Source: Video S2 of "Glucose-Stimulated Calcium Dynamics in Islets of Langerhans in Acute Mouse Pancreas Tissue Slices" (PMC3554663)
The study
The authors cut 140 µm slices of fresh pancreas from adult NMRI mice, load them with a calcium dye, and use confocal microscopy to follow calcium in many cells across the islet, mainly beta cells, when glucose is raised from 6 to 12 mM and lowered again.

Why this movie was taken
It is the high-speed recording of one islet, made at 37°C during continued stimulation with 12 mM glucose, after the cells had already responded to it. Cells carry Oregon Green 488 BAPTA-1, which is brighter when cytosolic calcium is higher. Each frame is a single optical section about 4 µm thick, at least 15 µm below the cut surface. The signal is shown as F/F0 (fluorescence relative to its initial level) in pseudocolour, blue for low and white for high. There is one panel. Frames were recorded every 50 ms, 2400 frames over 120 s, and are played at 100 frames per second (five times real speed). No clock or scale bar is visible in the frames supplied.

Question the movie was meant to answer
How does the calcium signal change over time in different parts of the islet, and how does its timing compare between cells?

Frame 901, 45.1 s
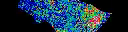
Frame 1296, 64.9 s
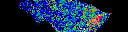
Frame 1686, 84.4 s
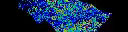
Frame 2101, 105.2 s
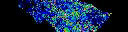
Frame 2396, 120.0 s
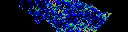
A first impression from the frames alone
The far beta-cell group changes from following nearly every wave to intermittent, near-alternate capture. Seen: the far group answers nearly every wave until about 70 s. Its responses then become weak near 72 and 84 s and weak or absent near 92, 100 and 113 s, while the interior keeps firing. In the notes' counts, it fully answers 15 of 16 waves that follow a full response before 70 s, but only 2 of 7 after. All six waves that follow a weak or missed response succeed. Known: an excitable region driven across a weak junction can pass from 1:1 to 2:1 or mixed capture when recovery slows. Inference: within one islet at constant 12 mM glucose, the far border drifts across such a transition. The rhythm is slowing at the same time, which should make following easier, so the far cells or their coupling probably change. Light exposure is a possible cause.

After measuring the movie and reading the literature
One islet end starts skipping calcium waves
In one mouse islet held at constant high glucose, calcium waves keep crossing the middle of the tissue, but a sharply bounded group of cells at the far end missed or only partly answered 5 of the last 12 waves, after 1 of the first 18, and answered fully on the wave after each of the 6 failures.

Beta cells in an islet are electrically coupled, and at steady high glucose calcium waves cross them every few seconds. The source paper uses this movie to show orderly left-to-right waves. The first reader noticed the far right group ceasing to follow every wave.

The change is in the pixels. Thirty waves cross the interior. The far core is silent at 21.8, 91.6, 100.0 and 113.2 s, partial at 71.6 and 83.6 s, and full in the other 24. After a full response it followed 15 of 16 waves before 70 s and 2 of 7 later, and it answered fully after 6 of 6 failures. The change holds when the split point is scanned (p = 0.008). It depends on counting the two partials: silent misses alone go from 1 of 16 to 3 of 7 (p = 0.067). Bleaching lowers the baseline but cannot give a near-zero response and then a full one in the same cells. A small transient could still be hidden at the dark display floor.

The failures have a place. In late misses the interior is as bright as in successful waves, and the signal falls to about a third over a few pixels and a tenth further in. Upstream amplitude does not differ detectably. Successful waves are abruptly delayed at the same border, as in the paper's Figure 5B. In both partials the lower core is invaded more than the upper cells. This fits intermittent propagation failure. It is not a settled 2:1 rhythm: two pairs of consecutive full responses occur late.

Why following worsens as the rhythm slows is unresolved. Five of six failed waves followed a cycle shorter than the slow trend (p = 0.007-0.008 with interior timing). That link disappears with left-lobe timing (p = 0.43), is not significant in late waves alone (p = 0.19), and simple rest does not predict failure (p = 0.43). Two early waves with short cycles succeeded. I treat it as exploratory. A loss of excitability or coupling is inferred; voltage, coupling and light dose were not measured, and no other movie can test it.

The paper averages six oscillations, plots three, and calls the plateau response invariable; the figures I opened show no skipping. Later work from the group already says waves do not always include all cells, and that wave similarity can drift. What is left as new is a wave-by-wave account of one fixed group shifting to intermittent following in one islet. Two older relevant papers could not be opened.

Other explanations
1. Bleaching, focus or display artefact (3%). For: far-core baseline falls 1.73 to 0.42 and up to 24% of pixels reach the dark floor. Against: full responses of 6.8-7.3 lie between near-zero misses in the same cells.
2. Random failures at constant rate (12%). For: one early miss, p = 0.095 unconditional scan, p = 0.067 for silent misses alone, no significant alternation. Against: 1 of 16 to 5 of 7, scan p = 0.008.
3. Weaker or shorter-reaching interior waves in failed cycles (5%). For: border amplitude tends lower (late failures 2.6, 1.2, 1.6, 1.5, 1.8; late full 1.4-3.1), detrended right-interior p = 0.10. Against: no upstream difference is significant, with few events.
4. Far group as a weakly coupled oscillator losing phase lock (10%). For: lag in full waves varies 0.15-1.12 s (1.25 s in one partial), and at 109.2 s it fires almost with the interior. Against: no out-of-phase far response.
5. Change in wave entry from outside the 4 µm plane (5%). Untestable in one section.
Cause of the drift (light, metabolism, coupling) is untested under every reading.

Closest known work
Nearest opened: PMC5743929 (passages plus results/discussion): slices from the same group; says waves do not necessarily always encompass all beta cells, citing the source paper and Benninger 2008 among others. Same: partial waves in a heterogeneously coupled islet. Left as new: one fixed group counted wave by wave, its border, success after 6 of 6 failures, and more failures with time at constant glucose (theirs become more global after activation).
PMC6624746 (passages): mostly global plateau waves at 12 mM; local waves and an excitable-cell model; no region passing to intermittent capture in the passages read.
PMC8139480 (passages): similarity between waves falls later in a control recording, so drift is known; no block of one group described there.
PMC3855743, PMC3585390, PMC9240343 (passages): no wave-by-wave failure found.
PMC4935945 (abstract opening only): Wenckebach block in cardiac models; a parallel for the mechanism.
PMC1301315 and PMC2567951: not available, and the most likely places for a precedent, so "not found" is limited.

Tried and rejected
The second script of a check used the wrong column for far-core amplitude; its sequence, rest, lag and significance results are discarded and were redone in checks (its upstream amplitudes are unaffected). Progressive lag before failure: not seen (full wave before each failure lags 0.68, 0.58, 0.65, 0.69, 0.47, 0.15 s, against about 0.4-1.1 s generally). Untrended cycle and rest as predictors: no (p = 0.97, 0.43). Cycle residual in late waves alone: p = 0.19. Silent misses alone: p = 0.067 or 0.27. Weaker upstream drive: no significant difference, low power. Stable alternation: not shown. Interval measures and reference sites were chosen after seeing the data.

